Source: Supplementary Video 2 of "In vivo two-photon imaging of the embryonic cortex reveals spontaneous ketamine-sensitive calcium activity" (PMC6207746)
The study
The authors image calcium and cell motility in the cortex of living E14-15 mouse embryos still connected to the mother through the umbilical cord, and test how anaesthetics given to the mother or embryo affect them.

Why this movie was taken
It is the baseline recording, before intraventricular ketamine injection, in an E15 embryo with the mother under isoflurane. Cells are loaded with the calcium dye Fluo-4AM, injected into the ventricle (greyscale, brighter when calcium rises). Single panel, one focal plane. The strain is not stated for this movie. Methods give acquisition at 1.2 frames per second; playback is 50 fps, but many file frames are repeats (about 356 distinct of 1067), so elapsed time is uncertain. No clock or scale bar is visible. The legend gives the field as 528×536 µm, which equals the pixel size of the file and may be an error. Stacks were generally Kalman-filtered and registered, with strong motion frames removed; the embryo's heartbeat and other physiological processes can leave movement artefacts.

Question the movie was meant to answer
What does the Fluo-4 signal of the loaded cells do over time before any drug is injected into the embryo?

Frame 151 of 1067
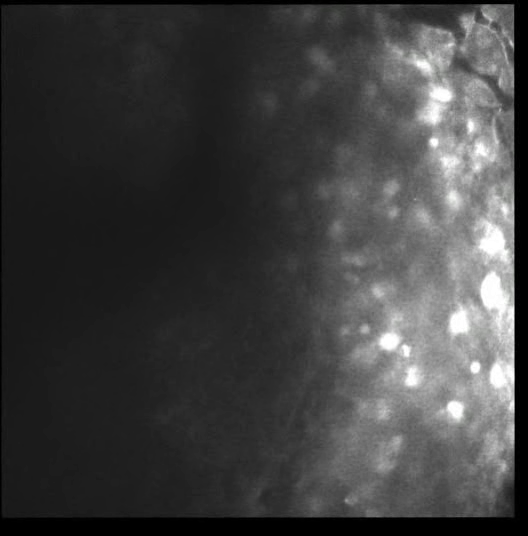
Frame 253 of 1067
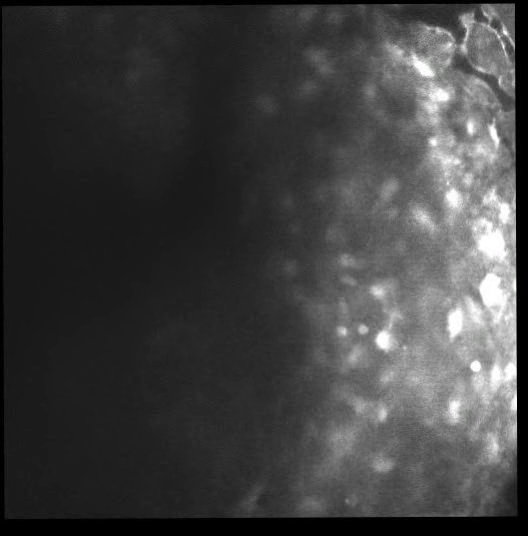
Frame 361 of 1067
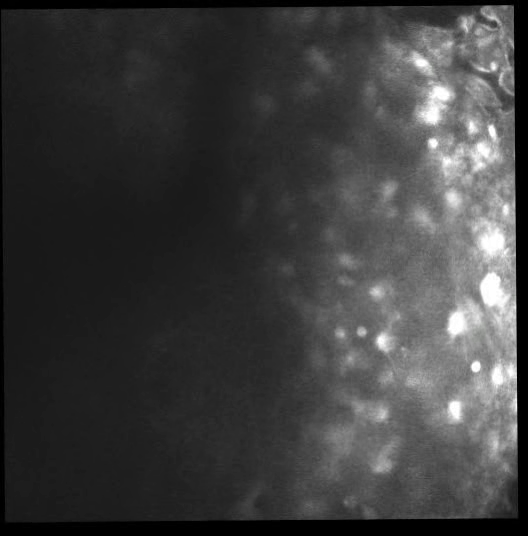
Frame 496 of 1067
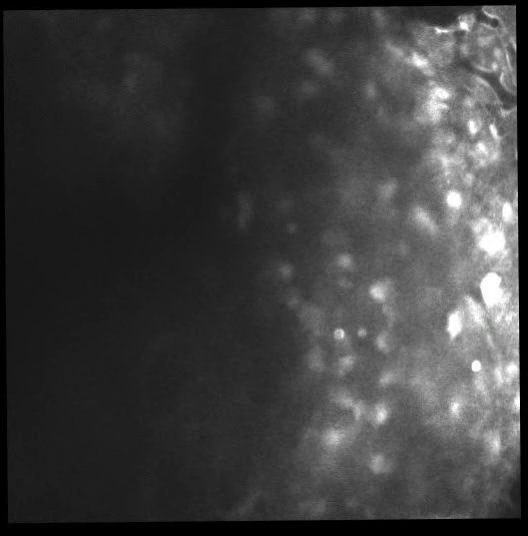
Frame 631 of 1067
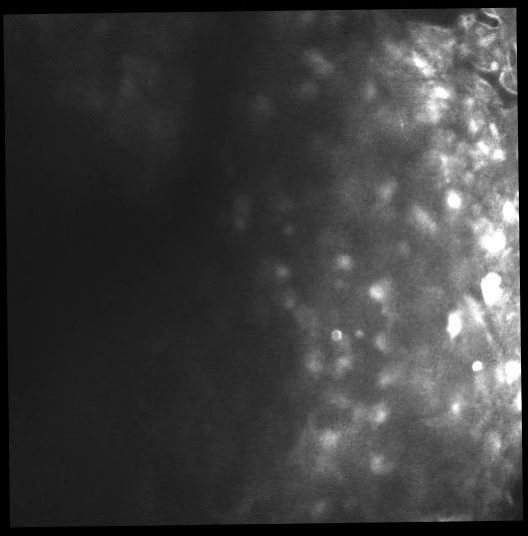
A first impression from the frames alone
A bright round body leaves its place, travels in about 40 frames, and then stays put. Frames: a small near-saturated round body holds its place from the start to about frame 396. Its site is emptied by frame 427, a streaked signal lies farther along at 457, and a bright compact cell sits where only a dimmer cell had been at 487-518. It stays there to the end. Neighbouring tissue hardly shifts. Knowledge: if the uncertain scale and timing hold, this is far faster than neuronal migration and faster than typical amoeboid crawling, but slower than most blood flow. Inference: a cell or dye-filled particle carried or rolling in a small vessel or perivascular space and then arrested, possibly against or taken up by the cell at the destination. The long rest before and permanent stop after are unexplained.

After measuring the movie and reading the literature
A bright body hops 55 micrometres, then lodges
In one recording of a living mouse embryo's cortex, one small dye-filled round body that had sat still for nearly six minutes moved about 55 µm in roughly 40 seconds, in two slow glides and two fast hops, and then stayed on or beside another bright cell.

What cannot be tested comes first. There is no blood or immune marker, no depth information and no raw stack, so what the body is, what moved it and whether it was taken up by the cell it reached remain open. What follows rests on one event in one of five movies examined.

The first reader is right about what is seen. A small, nearly saturated round body sits at one spot in the E15 cortex for over 400 acquisitions and then leaves. It glides about 13 px over frames 417-431, hops about 17 px by 437, creeps to 453, and hops again onto a dimmer cell by 457-461, where it stays. The surroundings shift by no more than 0.3 px. The origin is left empty. The destination gains at least 6.9k units of signal against 8.4-9.5k carried by the body, limited by saturation.

Three measurements temper this. The body's contrast roughly halves at frames 435-437, so identity across the first hop is inferred. Image change is mildly raised at 433-443, and the authors deleted strong-motion frames before filtering, so that hop may look faster than it was. And the destination had once before been equally bright, so its brightness alone proves nothing; its persistence and the tracked arrival do the work.

Six calcium peaks in the file line up with Fig. 5c at 0.828 s per file frame, so one file frame is one 1.2 fps acquisition up to about frame 350. Extending that to the event, with about 0.93 µm per pixel read by eye from Fig. 5b, the body moved about 55 µm in about 40 s, about 1.3 µm/s. That is some fifty times the authors' somatic speed (0.024 µm/s) and above known amoeboid crawling. The streak at 455-457 is partly the Kalman filter's memory.

The speed and stop-go pattern favour something pushed or rolled passively and then lodged. A rolling and arresting blood or immune cell is a fair rival, since surgery alone induces some rolling and adhesion in mouse fetuses. No lumen is visible and no second body takes the path.

I found no clear repeat in four other movies, but the automatic search was too unspecific to show absence, and one of the three candidates inspected is ambiguous. The paper reports slow motile cells as a class but not this event: its Fig. 5 shows the body at rest and ends near frame 354, about 60 frames before it moves.

In sum: a genuine single event, probably mechanical, of modest interest.

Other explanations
1. Leukocyte or macrophage rolling then arresting in an unlabelled small vessel: about 20%. For: stop-go motion and arrest; surgery alone causes some rolling and adherent leukocytes in mouse fetuses (PMC7858264). Against: no lumen or blood marker; dye came from the ventricle; slow for rolling (general knowledge).
2. Active fast migration of a microglia-like cell: about 12%. Against: glides near 60 µm/min, faster hops, compact shape, no leading process. It gains if deleted frames hid time.
3. Two independent cells, one dimming and one brightening: about 5%. For: contrast drop at 435-437, and the destination had reached a similar brightness before. Against: body tracked at 439-453 between the two sites, lasting gain, empty origin.
4. Whole-tissue jump or deleted motion frames as the full account: about 8%. The authors deleted strong-motion frames before filtering and image change is mildly raised at 433-443. This could exaggerate hop 1 but cannot move one body 58 px through still neighbours.
5. Kalman filtering alone: rejected as cause; it explains ghosting and part of the streak, not the displacement.

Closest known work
- PMC6207746 (source, opened): nearest. Same: moving round Fluo-4-loaded cells in E14-15 cortex in vivo. Differs: about 50-fold slower, no rest-hop-lodge event. What is left as new is one undescribed fast event.
- PMC7858264 (passages opened): nearest for the mechanism. Same: mouse fetus still connected to the placenta; cells roll, adhere and crawl, some from surgery alone, brain listed as a site. Differs: labelled blood cells in identified vessels, mainly yolk sac.
- PMC7758622 (passages opened): macrophages arrive in ventricles from E10.5 and can cross ventricular walls in embryonic slices. Differs: slices, no hop and arrest in the passages read.
- PMC5758709 and PMC6325556 (abstracts only): related cell types, different events.

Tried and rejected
- Repeated frames as the source of the jumps: rejected. No identical neighbours among kept frames, no period-3 pattern, calcium peaks fit 0.828 s per file frame.
- Drift or registration: rejected.
- Automatic nearest-peak tracking: confirms the first glide, then switches to the destination cell at 437; discarded in favour of a check and the image sheets.
- Automatic step and transient search: ranks this event first in the main movie for loss of a spot (-72.5 at frame 423), so it finds the known case. It also returns hundreds of flicker and motion candidates in each other movie, so it is too unspecific to prove absence.
- Checks failed with code errors and were rerun.
- Not examined or not available: Videos 6-8, raw frames, z information.

